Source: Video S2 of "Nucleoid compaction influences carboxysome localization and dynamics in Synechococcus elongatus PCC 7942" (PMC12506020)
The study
Carboxysomes are protein-based compartments that fix carbon dioxide. In growing cells they are positioned by a two-protein system, McdA and McdB, that uses the nucleoid (the bacterial chromosome) as its matrix. The authors ask how growth state, stress and nucleoid compaction affect where carboxysomes sit and how they move.

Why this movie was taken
It shows live rod-shaped cells from a stationary phase batch culture (grown several weeks without dilution, OD750 above 10), as the counterpart of a movie of exponential phase cells. Carboxysomes are labelled with RbcS-mTurquoise2 (cyan), a tagged Rubisco small subunit expressed in addition to the untagged native copy. Cyan is overlaid on grey phase contrast, which shows the cell outlines. Single panel, cells on a BG11 agarose pad, 100× objective, 21 frames. Frame interval is not given and no clock is printed. The scale bar is unlabelled; it is probably 2 µm, as in the paper's figures.

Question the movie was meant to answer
How are carboxysomes arranged in stationary phase cells, and how much, if at all, do they move over time?

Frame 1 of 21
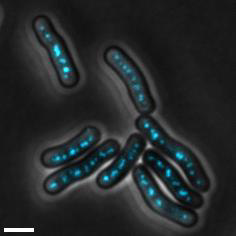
Each of these eight *S. elongatus* cells carries several carboxysomes, protein shells that enclose Rubisco with carbonic anhydrase. Bicarbonate entering the shell is converted to CO2 beside Rubisco, which favours carbon fixation over the wasteful reaction with oxygen. RbcS-mTurquoise2 reports where Rubisco is packed; McdA, McdB and DNA are unlabelled here.

In growing cells, other work shows that ATP-bound McdA coats the nucleoid while McdB on carboxysomes binds it and triggers its release. Each carboxysome then moves toward remaining McdA, which spaces the set along the chromosome and lets both daughters inherit some. The movie asks whether carboxysomes keep this order, and how mobile they are, after weeks without dilution, when growth has probably been slowed by nutrient depletion and self-shading.

At this moment the carboxysomes are still distributed along the long axis, with roughly four to eight resolvable foci per cell rather than one polar aggregate. Spacing and brightness are uneven: some foci are large or elongated, perhaps neighbours too close to resolve or carboxysomes holding more Rubisco, and the upper curved cell has dimmer, smaller ones. The retained spread could reflect active McdAB positioning, or an earlier arrangement held in place by a crowded cytoplasm or compacted nucleoid. One frame cannot separate these; the movement to come will help.

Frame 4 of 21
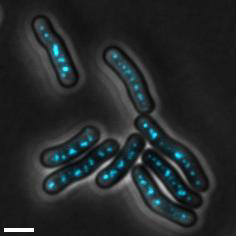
The carboxysomes keep their places: in every cell the bright foci hold the same order and nearly the same spacing, and none crosses a neighbour or travels to a pole. What remains is local jostling. In the cell at the centre of the cluster, an elongated focus becomes more compact, and in the long cell beside it a smeared pair near one pole resolves into two. Such changes suit closely packed carboxysomes shifting or turning slightly, rather than fusing or splitting. Dim foci seem more restless, but focus and noise affect them most.

This confinement fits caging by a crowded cytoplasm or compacted nucleoid. In other bacteria, low metabolism makes the cytoplasm glass-like, restraining large particles most, and carboxysomes are large. Yet McdAB positioning can also hold cargo near set points, so stillness does not show the system is off. The cells neither lengthen nor divide visibly, but the unknown frame interval prevents a growth estimate.

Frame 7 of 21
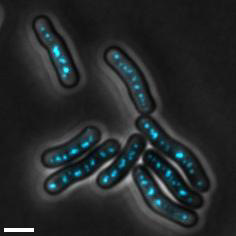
The carboxysomes remain confined. After the small shift shared by all the cells is discounted, each bright focus keeps its neighbours and its place along the cell axis, with no directed run and no collapse toward a pole.

The local rearrangements prove reversible. In the short cell at the centre of the cluster, the focus that had become compact is elongated again by the next frame and stays so, while its neighbour toward the brighter pole tightens and separates more clearly from the polar focus. This back-and-forth favours two or more unresolved carboxysomes tilting or shifting within a shared pocket over fusion, although slight focus changes could contribute.

Most resolved foci move less than about 0.1 µm, if the bar is 2 µm. A few dimmer ones, as in the far half of the long cell in the right-hand trio, shift by up to about 0.2 µm. If dim foci are smaller carboxysomes, greater mobility would suit size-dependent caging, but their positions are also the least certain. Weak McdAB tethering remains possible.

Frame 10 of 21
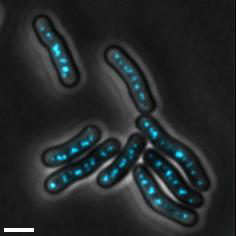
The carboxysomes still rearrange only within their own neighbourhoods. Each cell keeps its pattern of bright foci, and no carboxysome makes a sustained run along the nucleoid axis.

The most lasting change is in the middle cell of the right-hand trio. Two dim foci between its second and last bright foci are replaced in frame 8 by one brighter focus, which persists through frame 10. Two carboxysomes have probably come to overlap or moved into focus together, since fusion of shelled particles is unlikely. In the outermost cell of the cluster's left side, an elongated bright focus resolves into two in frame 9 and partly blurs together again in frame 10. Toward that cell's other pole, two foci draw closer without merging, from about 0.5 to 0.35 µm apart if the bar is 2 µm. In the short central cell, the focus next to the bright polar one, which had tightened earlier, lengthens again.

Because bright foci are also restless, size-dependent caging is only weakly supported. Probably the crowded cytoplasm or nucleoid leaves small pockets for passive jostling, though short-range McdAB tethering would look similar. The cells show no measurable elongation, so growth is not visibly spreading the carboxysomes apart.

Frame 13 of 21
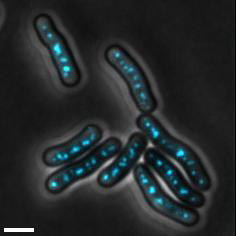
The carboxysomes remain confined, but one local group shows more clearly what the bright elongated foci are. In the short central cell, the elongated mid-cell focus, which had shown two lobes only fleetingly, opens into at least two by frame 11 and stays resolved through frame 13, with the parts staggered across the cell's width as well as along it. On the side away from the bright pole, a dim focus and a brighter elongated one stay distinguishable. Because the mid-cell group opens while its neighbours keep their places, focus drift of the whole cell is a poor explanation, though tilting of this group through the focal plane is still possible.

The room to move is probably a small pocket between nucleoid, thylakoids and cytoplasmic crowding. In growing cells, McdAB can also produce staggered arrangements (PMC6328274), so the zigzag does not identify the force at work. In the middle cell of the right-hand trio, the focus that replaced two dim ones stays single. Other cells largely keep their patterns, and no carboxysome leaves its neighbourhood, so the movement redistributes nothing at the cell scale.

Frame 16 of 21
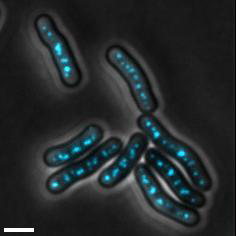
The carboxysomes still hold their neighbourhoods, and tight groups do not spread into emptier stretches. In the long cell of the right-hand trio, the cluster near one pole stays packed beside a stretch holding only dim foci, although a small focus within it becomes clearer by frames 15–16. Working McdAB positioning might be expected to push crowded carboxysomes apart, but this is not a decisive test. In the companion movie of growing cells, a close pair near one pole also stays together beside a gap. The unknown frame interval could hide slow correction, and the nucleoid McdA would use is unseen.

In the short central cell, the mid-cell group remains staggered and partly resolved through frame 16, so its opening has outlasted frame-to-frame flicker. In the middle cell of the right-hand trio, the single focus that earlier replaced two dim ones now dims and broadens, probably as overlapping carboxysomes begin to move apart, tilt or leave focus rather than lose Rubisco.

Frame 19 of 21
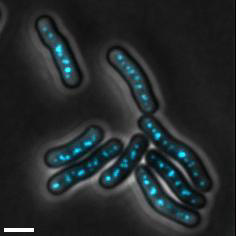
The carboxysomes keep shifting inside their pockets without spreading along the cells. In the short central cell, the mid-cell group goes from a compact ring-like patch to two main foci, then to a cluster of perhaps four or five by frame 19. It still occupies about the same stretch of the cell, roughly 0.5–0.6 µm if the bar is 2 µm, so these are probably several small carboxysomes changing depth or relative position rather than new ones forming. The exact count is unsafe, because the spacing is close to the optical limit and fine structure can be exaggerated by noise or processing.

In the middle cell of the right-hand trio, the focus that had broadened becomes compact and brighter again by frames 18–19, so that change was reversible. In the isolated cell, the focus between the two brightest groups stays elongated across the cell, tilting briefly in frame 18, and neither group moves away.

Local freedom with no net transport could reflect passive caging or McdAB holding each carboxysome near its place. The label cannot show whether McdA still cycles on the nucleoid.

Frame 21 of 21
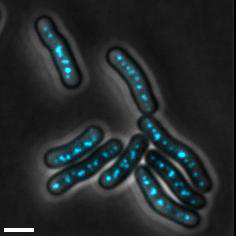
The carboxysomes finish the movie in essentially the order in which they began, still moving only within their pockets. In the middle cell of the right-hand trio, the third focus spreads crosswise in frame 20 and resolves into two by frame 21, restoring a pair much like the one seen there early in the movie. This supports carboxysomes that overlapped for a time rather than fusion or Rubisco loss. In the isolated cell, the focus between the two brightest groups remains a crosswise bar. The short central cell keeps its mid-cell cluster of about four foci, making one-frame noise a less likely cause of its substructure.

These stationary phase cells therefore keep carboxysomes spread along their length, unevenly spaced and locally mobile, with no visible net transport. Confinement by crowding or a compacted nucleoid is plausible, but stillness alone cannot show it. In the companion movie of growing cells, carboxysomes also keep their order over the same number of frames. Separating caging from McdAB tethering would need timed tracking in both states, McdAB mutants and a DNA label.

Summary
Carboxysomes enclose Rubisco with carbonic anhydrase, so bicarbonate becomes CO2 beside the enzyme. In growing *S. elongatus*, other work shows that McdB on each carboxysome displaces McdA from the nucleoid, and movement toward remaining McdA spaces the set (PMC6328274).

In these stationary phase cells, carboxysomes begin distributed but unevenly spaced (frame 1), and the major foci keep their order and neighbourhoods through frame 21. Changes stay local. In the short central cell, the mid-cell focus is elongated in frame 7, staggered and partly resolved by frame 13, and a cluster of about four foci by frames 19–21. In the middle cell of the right-hand trio, two dim foci (frames 3–7) give way to one brighter focus from frame 8, which resolves into two again at frame 21. These are probably neighbouring carboxysomes shifting or tilting in small pockets. No cell visibly grows or divides. Crowding or a compacted nucleoid could cage them, but McdAB tethering could also confine them. Without a frame interval, these events cannot be placed in minutes or turned into speeds.

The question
Carboxysomes remain spread along the stationary phase cells as uneven, roughly linear rows with some staggered groups, and no cell gathers them all at one pole. They are not frozen, but they move little: foci that stay resolved end a median of about 0.06 µm from where they began, and nearly all within about 0.15 µm, if the bar is 2 µm. Comparing frames 1, 7 and 21 shows the lasting order; frames 8, 13, 16 and 21 show local rearrangement.

The movie answers arrangement clearly for these eight cells, but mobility only partly, because time, focus and resolution limit measurement. The companion movie of three growing cells has smaller, more evenly spaced foci. Over its 21 frames they also keep their order and shift by similar distances, so without both frame intervals it does not show that mobility falls in stationary phase. The cause is also open. Companion movies of labelled McdA show pole-to-pole sweeps in growing cells, but only diffuse signal with brief local patches in stationary phase cells. That suggests weaker or less organised McdA gradients, not that McdAB is inactive. The lasting spread is compatible with either residual tethering or physical confinement.

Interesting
1. Several bright foci are probably groups of carboxysomes. The central cell's group stays together while its substructure changes (frames 13–21), suggesting a shared pocket, weak adhesion or weak McdAB separation, since growing cells lacking McdA or McdB also cluster carboxysomes (PMC6328274). I am moderately sure of the grouping, but not of its cause. Super-resolution imaging with a shell label, or cryo-electron tomography, could test it.

2. Cells of one culture differ. The upper curved cell keeps many dim, fairly evenly spaced foci, while others hold a few very bright ones (frames 1–21). This could reflect different carboxysome sizes, physiological states or reporter levels. The difference is clear, its meaning uncertain. Native Rubisco immunolabelling and single-cell growth after dilution would help.

3. The isolated cell has dim foci on one side of its shoulder and brighter groups on the other throughout. This could reflect unequal inheritance or assembly, perhaps across a stalled division site. The asymmetry is clear, but arrested division is a guess, since the shoulder may be only a bend. FtsZ and DNA labels, with lineage tracking as cells enter stationary phase, could test it.

